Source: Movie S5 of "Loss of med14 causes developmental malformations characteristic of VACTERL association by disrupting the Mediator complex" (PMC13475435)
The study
The authors study what MED14, the largest subunit of the Mediator transcription complex, does in organ formation, using zebrafish med14 mutants (a 17-bp CRISPR deletion) and a MED14 missense variant, I550V, found in a boy diagnosed with VACTERL association.

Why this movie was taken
It belongs to a set of mRNA-injection tests of cloaca function, in which med14 mutants receive GFP, wild-type human MED14 or human MED14-I550V. By its caption, this file is the I550V case. The mRNA was injected at the one- or two-cell stage. Red is rhodamine dextran, injected into the anterior gut at about 112 hours post fertilization; live imaging was about 8 h later (about 5 days). Grey is presumably transmitted light. One field, no labels. Time interval and scale are not given. Identification rests on the caption and file order; the frames carry no label to confirm the genotype or the injected mRNA.

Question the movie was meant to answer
How does the dextran in the gut move, and does any leave the body through the cloaca?

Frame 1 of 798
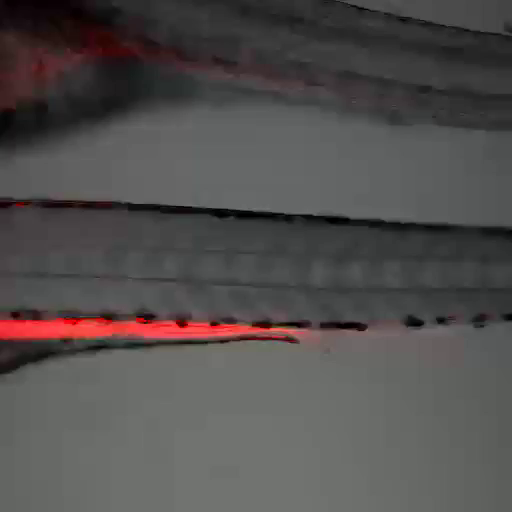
The main larva is a zebrafish at about 5 days, with its trunk on one side and its tail on the other. The notochord and muscle segments lie above the gut, and melanophores line the back and the gut's upper edge. At this age the gut is normally an open epithelial tube wrapped in smooth muscle. Enteric neurons and pacemaker cells coordinate its contractions, and contents leave through the terminal hindgut, which opens together with the pronephric ducts at the cloacal region by 4 to 5 days (PMC7426641). Rhodamine dextran is largely unabsorbed, so it reports where luminal fluid goes. The experiment asks whether a med14 mutant given MED14-I550V mRNA has an outlet that works, which requires both an open passage and propulsion.

Eight hours after anterior injection, dextran has reached the hindgut: a dense column fills the lumen and tapers toward the end of the pigmented ventral body wall, a small lip. The gut is therefore continuous at least nearly to its end. Beyond the lip the signal becomes faint, and a weak haze lies beneath the tail; one frame cannot say whether this is dextran in the last stretch of the canal, dextran already released, or glow from the bright lumen. A neighbouring larva carries only weak, diffuse signal in its belly and ventral trunk, with no sharply bounded lumen, so it is not a useful comparison for gut filling.

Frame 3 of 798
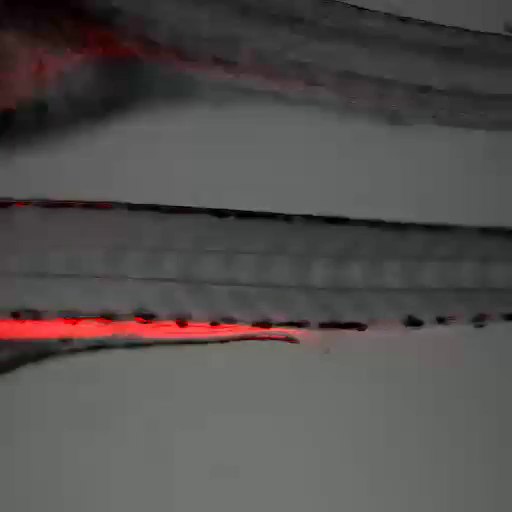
The hindgut holds its contents steady over these two frame steps: the dextran column keeps the same width and the same taper, and no constriction or bulge travels along it. The lip of the ventral body wall has not moved, and the faint signal beneath the tail neither spreads nor brightens, so nothing is visibly leaving the larva here.

This says little about whether the outlet works. In other zebrafish larvae, weak regular gut movements recur about once or twice a minute, while strong propulsive contractions behind a bolus come about three minutes apart on average (PMC8821699). A pair of frames this close together probably falls within a single phase of any such cycle. A resting gut, a closed vent and a gut that cannot propel its contents would all look alike over so short a span. The unchanged column does give a baseline against which later wall movement or loss of dextran can be judged.

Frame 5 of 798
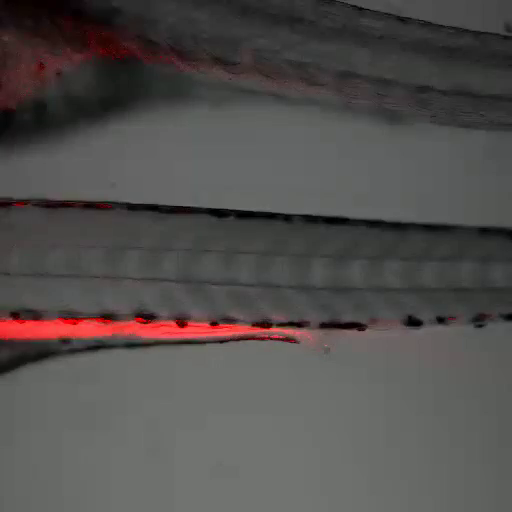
The hindgut is still at rest: the dextran column keeps its width and its taper, the gut wall shows no travelling constriction, and the lip of the ventral body wall stays where it was. The terminal gut has therefore not visibly expelled anything over this interval.

The faint signal just behind the lip now resolves into a thin, curved wisp leading to a small dark structure beyond the pigmented body wall. Both were already there, and the picture has sharpened overall through video compression, so this is not new release. The wisp may be a little dextran in the last, narrow stretch of the canal; its shape proves neither an open passage nor active expulsion.

Not all weak signal need be dextran. The pigment stripe along the back, far from the gut, also carries some, probably from pigment-cell autofluorescence or reflection, so the specks beside melanophores under the tail are poor evidence of release.

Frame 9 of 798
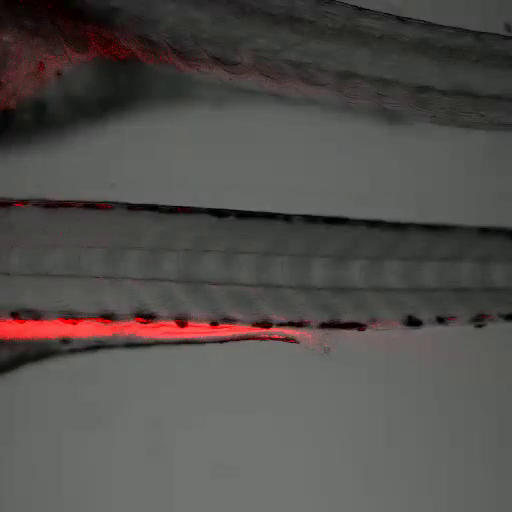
The hindgut remains quiet, with no contraction wave and no expulsion over these four frame steps. The lumen is about 30% narrower at one point partway along the dextran column than on either side of it, but this narrowing stays at the same place beside the same melanophores. It is therefore part of the gut's resting shape, or possibly a held contraction, and not a ring of muscle contraction travelling toward the vent. Nearer the vent, fine dark lines run lengthwise through the dextran and also keep their positions. They are probably folds of the hindgut epithelium, which would divide the fluid into thin layers where the lumen tapers.

Signal behind the lip looks more speckled and spread out, but similar speckle appears at the same time along the notochord and in the neighbouring larva, so it reflects image noise and compression rather than fresh dextran.

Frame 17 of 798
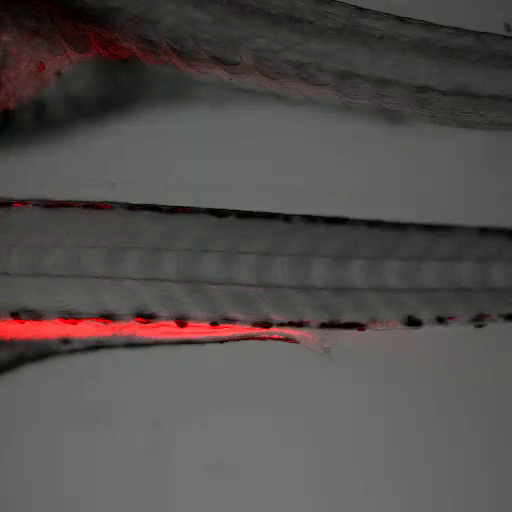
The hindgut stays at rest through these eight frame steps: no ring of contraction forms, the dextran column keeps its taper, and the dim stretch beyond the lip does not fill. The standing narrowing and the lengthwise dark lines also hold their places, which fits resting wall shape and epithelial folds, though a sustained contraction remains possible for the narrowing.

The trunk muscle segments and notochord are equally still, so the larva is probably anaesthetised or embedded. That helps the test, because any later shift of the dextran can be credited to the gut rather than to body movement.

Behind the lip, the faint signal still reaches the small dark structure in the same place. This persistence suggests more than random noise, but scattered light from the bright lumen would persist too. With no growing plume, the frames show no active expulsion; slow seepage that quickly dilutes could go undetected.

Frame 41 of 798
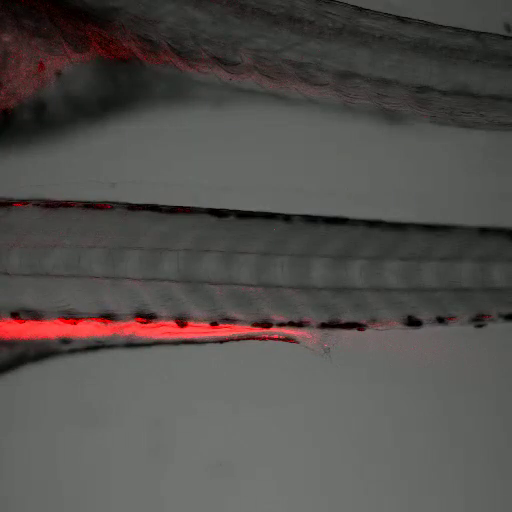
The hindgut stays at rest over these 24 frame steps. The dextran column keeps its width, standing narrowing and lengthwise folds, and the pigmented lip does not move. No contraction wave passes, and the weak signal beneath the tail only flickers. The quiet spell is now longer, but without a frame interval it cannot be called a loss of motility. Anaesthesia could damp the gut, although zebrafish larvae under tricaine have still shown gut contractions elsewhere (PMC8821699, PMC11602112).

The anatomy behind the lip matters for reading the test. A faint line running parallel above the back is probably the edge of the transparent dorsal fin fold, and a matching ventral fold should lie under the tail. In the study's larvae that do excrete, wild type or mutants given wild-type MED14, the hindgut bends beyond the end of the pigmented wall and crosses this fold to a small rim where dextran emerges. The curved wisp and the dark structure here match that canal and rim. Dextran therefore stops mainly at the entrance to the terminal canal, with only a trace inside it, and the trace does not count as release.

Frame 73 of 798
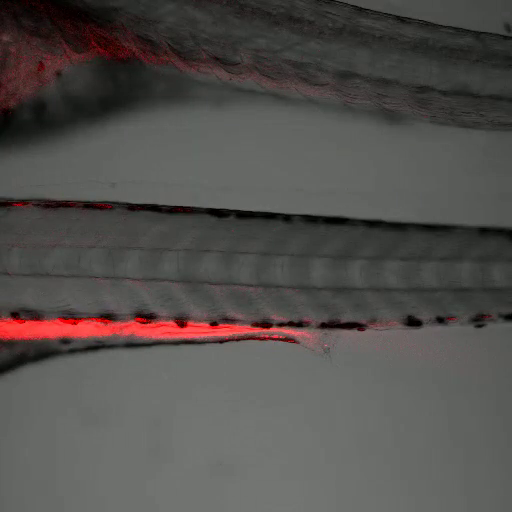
The hindgut is still holding its contents, with no sign of propulsion or emptying over these 32 frame steps. The dextran column keeps its width back to the trunk side and its taper toward the vent. The standing narrowing and lengthwise folds stay beside the same melanophores, and the wisp beyond the lip neither lengthens nor fills. As that wisp probably lies in the terminal canal through the fin fold, no new bolus has been pushed into it. Pressure in the lumen is therefore probably steady, but this cannot distinguish a closed outlet from an open one with a resting gut behind it.

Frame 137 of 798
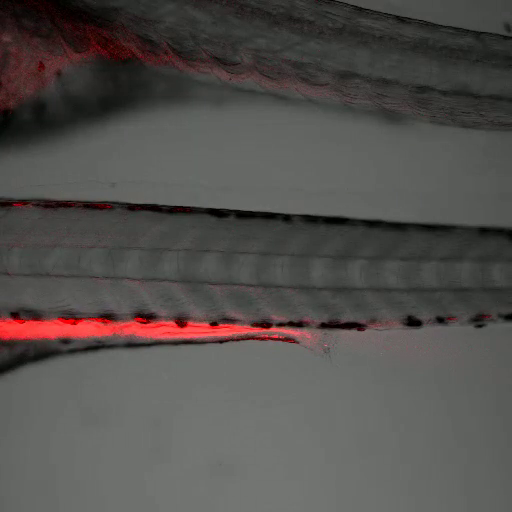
The hindgut still shows no propulsion or emptying over these 64 frame steps. The dextran column keeps its taper, standing narrowing and lengthwise folds, and neither the lip nor the weak signal around the terminal canal changes beyond flicker. Followed at close spacing throughout, the wall shows no constriction that comes and goes, so only a twitch as short as a frame or too slight to alter the lumen's outline could be missed.

The standing narrowing has now outlasted many frames, which makes fixed wall shape more likely than muscle contraction, but sustained smooth-muscle tone could look the same. The lumen signal is partly saturated, so its steady brightness cannot exclude slow dilution or seepage; the unchanged outline is the firmer evidence that little volume has left. Whether the outlet can open in this presumed I550V-injected mutant remains untested until the gut contracts or dextran visibly passes the vent.

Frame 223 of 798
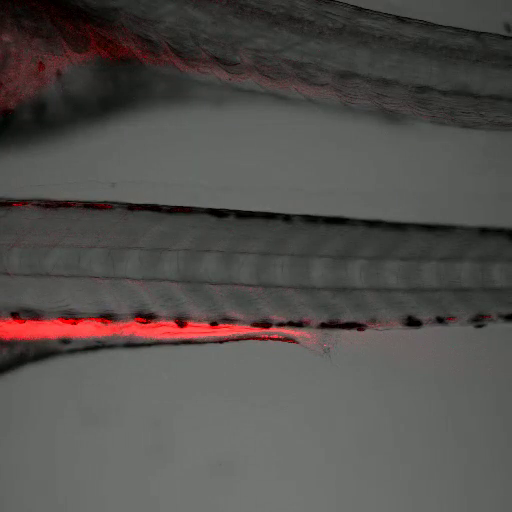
The hindgut still neither propels nor empties its contents over these 86 frame steps. The dextran column keeps its outline and lengthwise folds, the lip stays put, and the faint signal beneath the tail changes no more than the flicker seen elsewhere in the larva. No contraction ring forms or travels anywhere along the filled lumen, so the gut is either quiescent or contracting too weakly to deform it.

Two persistent features are informative. The small dark structure beyond the lip has not drifted, as expected if it is the rim of the vent at the fin-fold margin and not loose debris. The dextran also keeps a sharp border with the tissue above, which rules out a large leak across the gut epithelium. A small one is not excluded, because weak signal lies along the muscle-segment boundaries and notochord edges, probably from autofluorescence or noise. The contents are being retained, but whether by a closed outlet or by lack of propulsion is still unresolved.

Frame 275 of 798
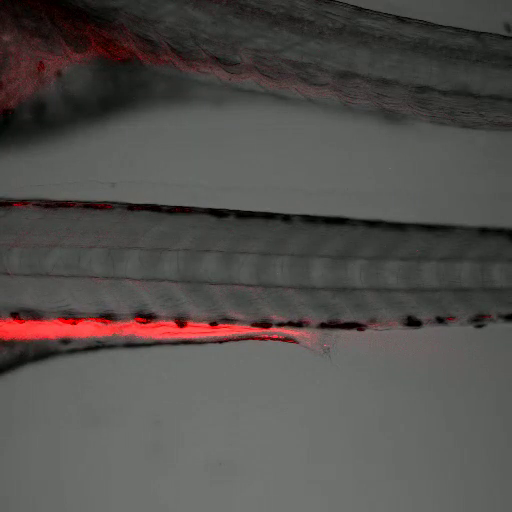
The hindgut remains at rest and keeps its contents over these 52 frame steps. The dextran column holds its width, taper and lengthwise folds, no ring of contraction forms, and the lip does not lift. The weak signal in the terminal canal neither lengthens nor fills, and the rim stays at its end, so no bolus has been pushed toward the opening. The neighbouring larva is equally still. The outlet in this presumed I550V-injected mutant therefore remains unchallenged by any visible contraction: neither closure nor patency has been shown.

The faint signal along the muscle-segment boundaries and notochord edges also stays where it was and does not grow. That fits autofluorescence or noise better than dextran leaking steadily from the gut, though a leak that happened before recording would look the same.

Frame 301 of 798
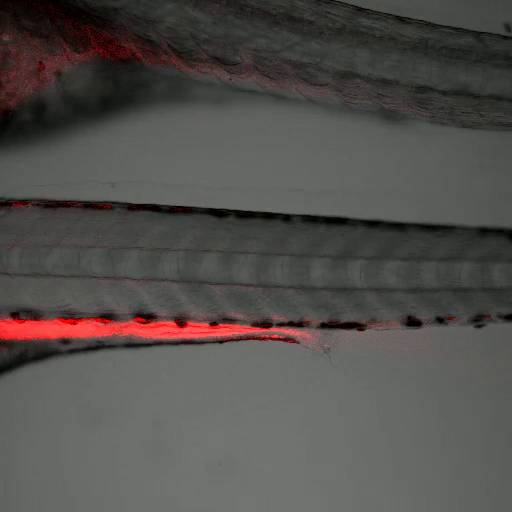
The hindgut is still at rest and retaining its contents. Over these 26 frame steps the dextran column keeps its width, taper and lengthwise folds, no constriction forms or travels, and the lip does not lift. The record without a contraction simply grows longer. It still cannot be called a motility defect without a frame interval.

The weak signal beyond the lip looks a little crisper, funnelling toward the rim of the presumed vent, but the whole picture sharpened with it and the signal did not lengthen. This shape fits a trace of dextran in the narrow terminal canal, though it shows no flow. With no pressure pulse reaching the outlet, its patency in this presumed I550V-injected mutant remains untested.

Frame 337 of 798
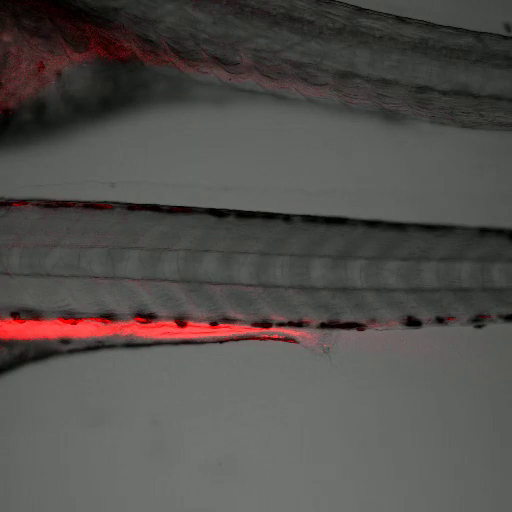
The hindgut stays at rest and keeps its contents through these 36 frame steps. The dextran column holds its width, taper and lengthwise folds, no constriction forms or travels, and the lip does not lift. The funnel of weak signal leading to the rim looks softer than before without any flow or shortening. Its position and overall strength have not changed, so compression is altering its crispness and not its content: the trace in the terminal canal is stationary.

The filled lumen shows that dextran could travel from the anterior gut to the hindgut during the roughly 8 h before imaging, but not how. Peristalsis may have carried it, or injection pressure and diffusion may have done much of the work, so its arrival is not proof of earlier motility. In this presumed I550V-injected mutant, retention near the vent would fit a blocked outlet, but equally an open one behind a resting gut.

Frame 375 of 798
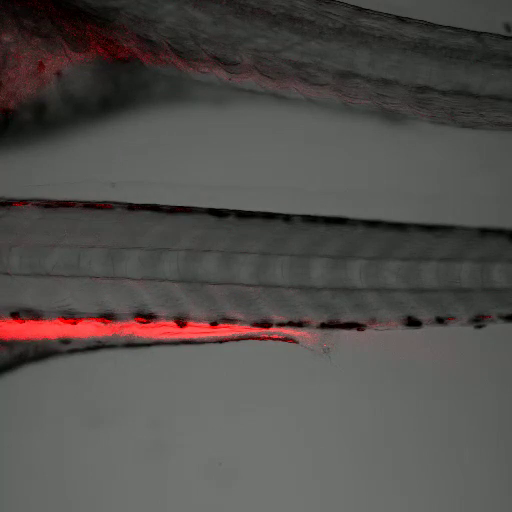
The hindgut is still at rest and retaining its contents over these 38 frame steps. The dextran column keeps its width, taper and lengthwise folds. No constriction forms in the wall, the lip does not lift, and nothing new appears in the presumed terminal canal or beyond the attached particle. Contents are not visibly shifting back toward the trunk either, so the gut shows neither expulsion nor reverse flow.

The faint signal along the muscle segments and notochord edges weakens by the end of the interval as fine tissue texture blurs with it. That points to noise and compression for at least part of this signal, making dextran leakage into the trunk less likely, though not excluded. The tapered end could be held narrow by resting muscle tone or by a malformed outlet. With no pressure wave reaching it, this presumed I550V-injected mutant has not yet shown which.

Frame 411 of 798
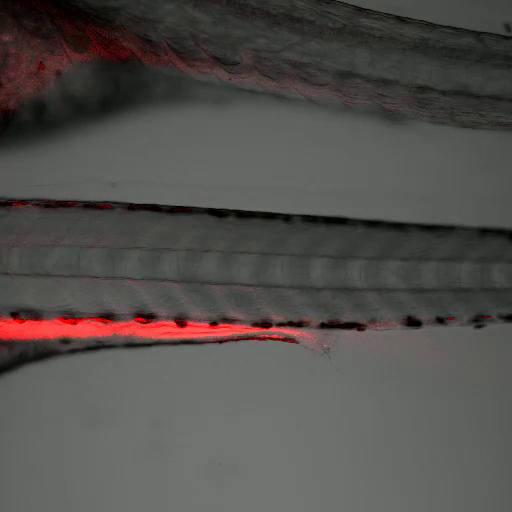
The hindgut is still at rest and retaining its contents over these 36 frame steps. The dextran column keeps its width, taper and lengthwise folds, no constriction forms or travels, and the terminal canal beyond the lip does not fill.

The funnel of weak signal from the lip to the rim is crisp again, along with the muscle-segment boundaries, as the picture sharpens. Its return in the same place and shape marks it as weak, real and stationary: probably dextran standing in the terminal canal or coating its wall, though light scattered from the bright lumen could contribute. The dark structure at its end looks like a small tuft with fine strands, one of which leaves it obliquely tailward, as the margin of the ventral fin fold would. That suits the rim of the vent better than loose debris, though some mucus may cling to it. Since it neither moves nor gains a plume, no outflow through the vent is visible, and patency in this presumed I550V-injected mutant remains unresolved.

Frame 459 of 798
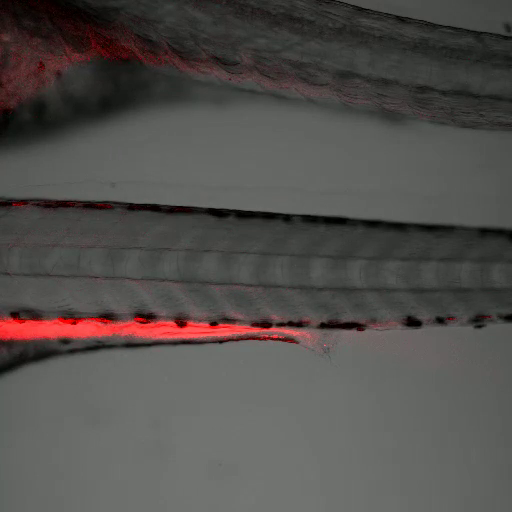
The hindgut is still at rest and retaining its contents over these 48 frame steps. The dextran column keeps its width, taper and lengthwise folds. Its lower border shows only slight irregularities that do not travel, so they are not a contraction wave. The terminal canal does not fill, and the tuft at the presumed vent stays in place, with no plume growing from it.

The faint haze beneath the tail deserves a second look. It forms a wedge that begins behind the vent and widens toward the tail, lying where the ventral fin fold should be, and none shows below the ventral body wall farther forward. A plume of freed dextran would be expected to be strongest at the vent's rim and to extend outward from it. The wedge therefore fits signal held within the fin fold, or light scattered by it, at least as well as dextran that left earlier, and it is poor evidence that the outlet of this presumed I550V-injected mutant has opened.

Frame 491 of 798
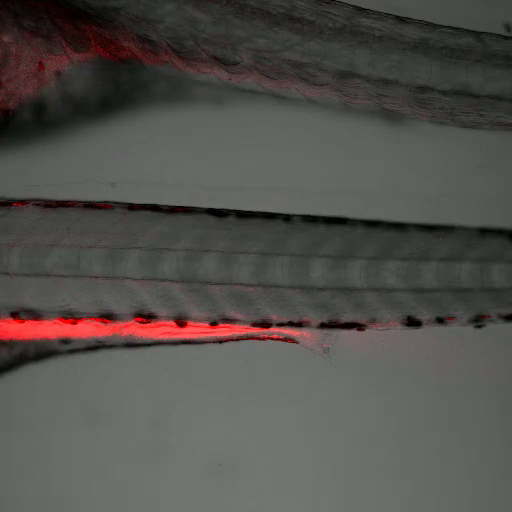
The hindgut is still at rest and retaining its contents over these 32 frame steps. The dextran column keeps its width, taper and lengthwise folds, no constriction forms or travels, and neither the lip nor the tuft at the presumed vent moves.

The haze under the tail is patchier near the vent, but signal in the neighbouring larva and the pigment stripe along the back fluctuates similarly, so this is not new release. Its persistence adds to what its shape suggested: dextran freed into open water should disperse unless replenished. A lasting haze therefore fits signal held in the ventral fin fold or embedding gel, or scattered light, better than a free plume. Slow seepage balanced by diffusion could also look steady, and without a frame interval I cannot say how much dispersal to expect. Patency in this presumed I550V-injected mutant remains unresolved.

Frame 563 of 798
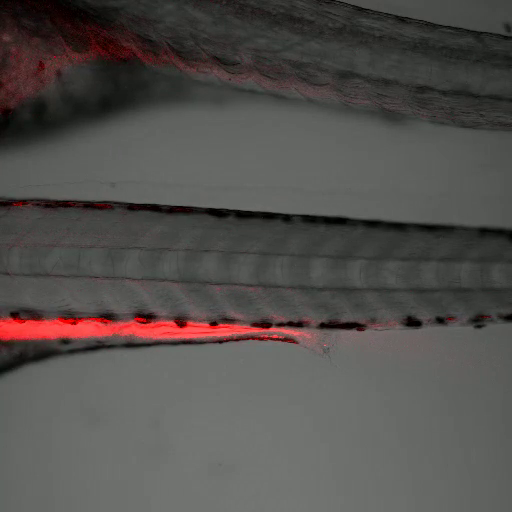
The hindgut is still at rest and retaining its contents over these 72 frame steps. The dextran column keeps its width and taper, no constriction forms or travels, and neither the lip nor the tuft at the presumed vent moves. The haze beneath the tail only flickers, no more than other weak signal in the field, so no dextran is visibly leaving.

The lengthwise folds in the tapered hindgut make this quiescence more convincing. Thin epithelial folds should shift or close when the surrounding muscle squeezes even slightly, and they can be followed where the partly saturated lumen farther forward would hide internal mixing. They stay in register from frame to frame, so weak, non-propulsive contractions also seem absent, unless they are very brief or occur only farther forward. In this presumed I550V-injected mutant, that still points to a gut that is not pushing, and leaves the outlet's patency untested.

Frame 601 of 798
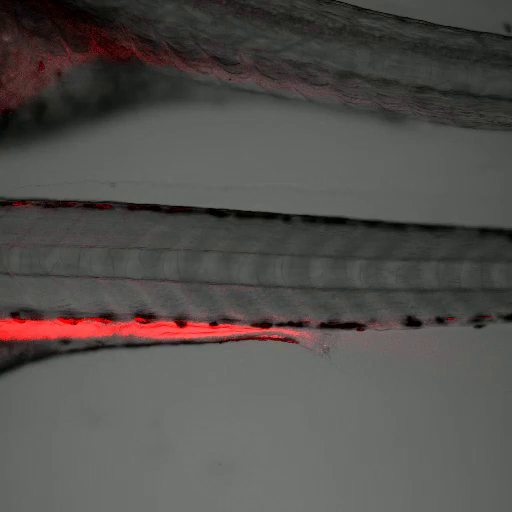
The hindgut is still at rest and retaining its contents over these 38 frame steps. The dextran column keeps its width, taper and lengthwise folds, no constriction forms or travels, and neither the lip nor the tuft at the presumed vent moves. Speckle between the lip and tuft flickers around a steady level, so it is not release.

The shape of the retained column says a little about the outlet. In zebrafish with an imperforate hindgut caused by slc20a1a knockdown, peristalsis continued and the distal gut swelled behind the blockage (PMC7426641); wild-type larvae plugged at the anus kept firing strong contractions (PMC8821699). Here the lumen narrows smoothly, its folds are not stretched flat and no contraction passes. A simple plug in front of an otherwise active gut is therefore less likely, but obstruction itself is not excluded: a small injected volume, weak propulsion or a stiff, narrow terminal gut could give the same taper. Patency in this presumed I550V-injected mutant remains untested.

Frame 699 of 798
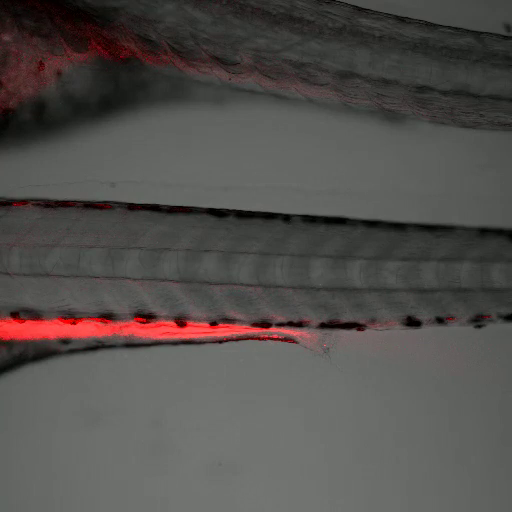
The hindgut is still at rest and retaining its contents over these 98 frame steps. The dextran column keeps its width, taper and lengthwise folds, no constriction forms or travels, and the lip and the tuft at the presumed vent stay put. The haze beneath the tail flickers without growing into a plume.

The stillness extends beyond the gut: muscle segments, notochord and melanophores also hold their places, and no blood flow or pulse is discernible, though blood cells may be too small to resolve here. Stillness of the trunk is what anaesthesia or embedding should give. Stillness of the gut is not, since gut contractions have been recorded in other larvae under tricaine (PMC8821699, PMC11602112), although a deeper dose or a recording shorter than one contraction cycle could still explain it. In this presumed I550V-injected mutant, retention is clear, but its cause is not.

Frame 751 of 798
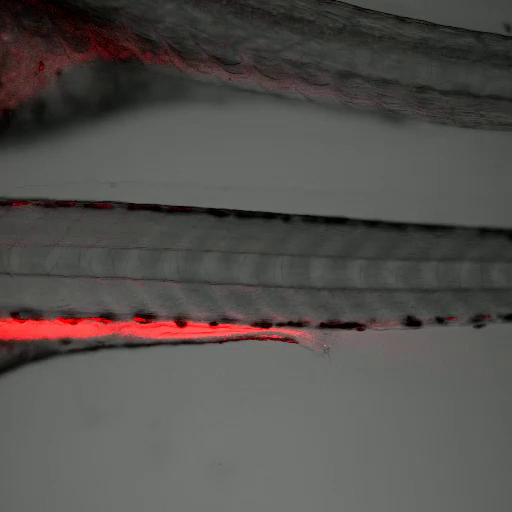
The hindgut is still at rest and retaining its contents over these 52 frame steps. The dextran column keeps its width, standing narrowing and lengthwise folds, no constriction forms, and the lip and tuft do not move. The haze beneath the tail looks slightly fainter at the end, but the change comes in one step as the whole picture loses texture through compression, so it shows neither release nor dispersal.

The timing of the rescue matters for reading this. Injected mRNA probably does not last to this age, whereas the gut and pronephros open at the cloaca between 4 and 5 days (PMC7426641). MED14-I550V supplied at the one- or two-cell stage would therefore probably act on early patterning of the terminal gut and its muscle and nerves, or through protein that lingers. In the study's companion movie, a mutant given wild-type MED14 the same way repeatedly fills its terminal canal and releases dextran, so early supply can be enough. The lack of any such pulse here fits an I550V protein that fails to restore function.

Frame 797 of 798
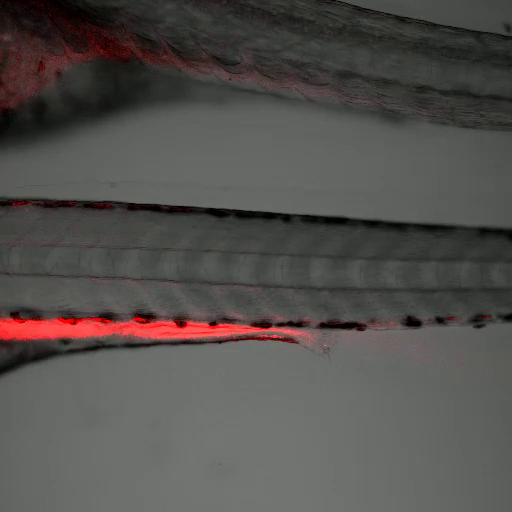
The hindgut ends the movie as it began, at rest and holding its contents. Over these last 46 frame steps the dextran column keeps its width, taper, standing narrowing and lengthwise folds, no constriction forms, and the lip and tuft at the presumed vent stay put. The haze beneath the tail only flickers, so no dextran visibly leaves.

This presumed I550V-injected mutant therefore has a gut continuous nearly to its end, but shows neither propulsion nor expulsion. The study's comparison larvae make that more telling. Wild-type larvae and a mutant given wild-type MED14 repeatedly push dextran into the terminal canal and release it at the rim, whereas an uninjected mutant and a mutant given GFP keep a still column, as here. The larva thus behaves like the unrescued mutants. What fails is still open: with no contraction, the outlet is never pushed against, so weak motility and a closed or narrowed outlet cannot be separated. The injected amount is unknown, some dextran may have left during the earlier 8 h, and intestinal transit can take many hours, so retained dextran alone is not abnormal; it is the absence of pulses that differs.

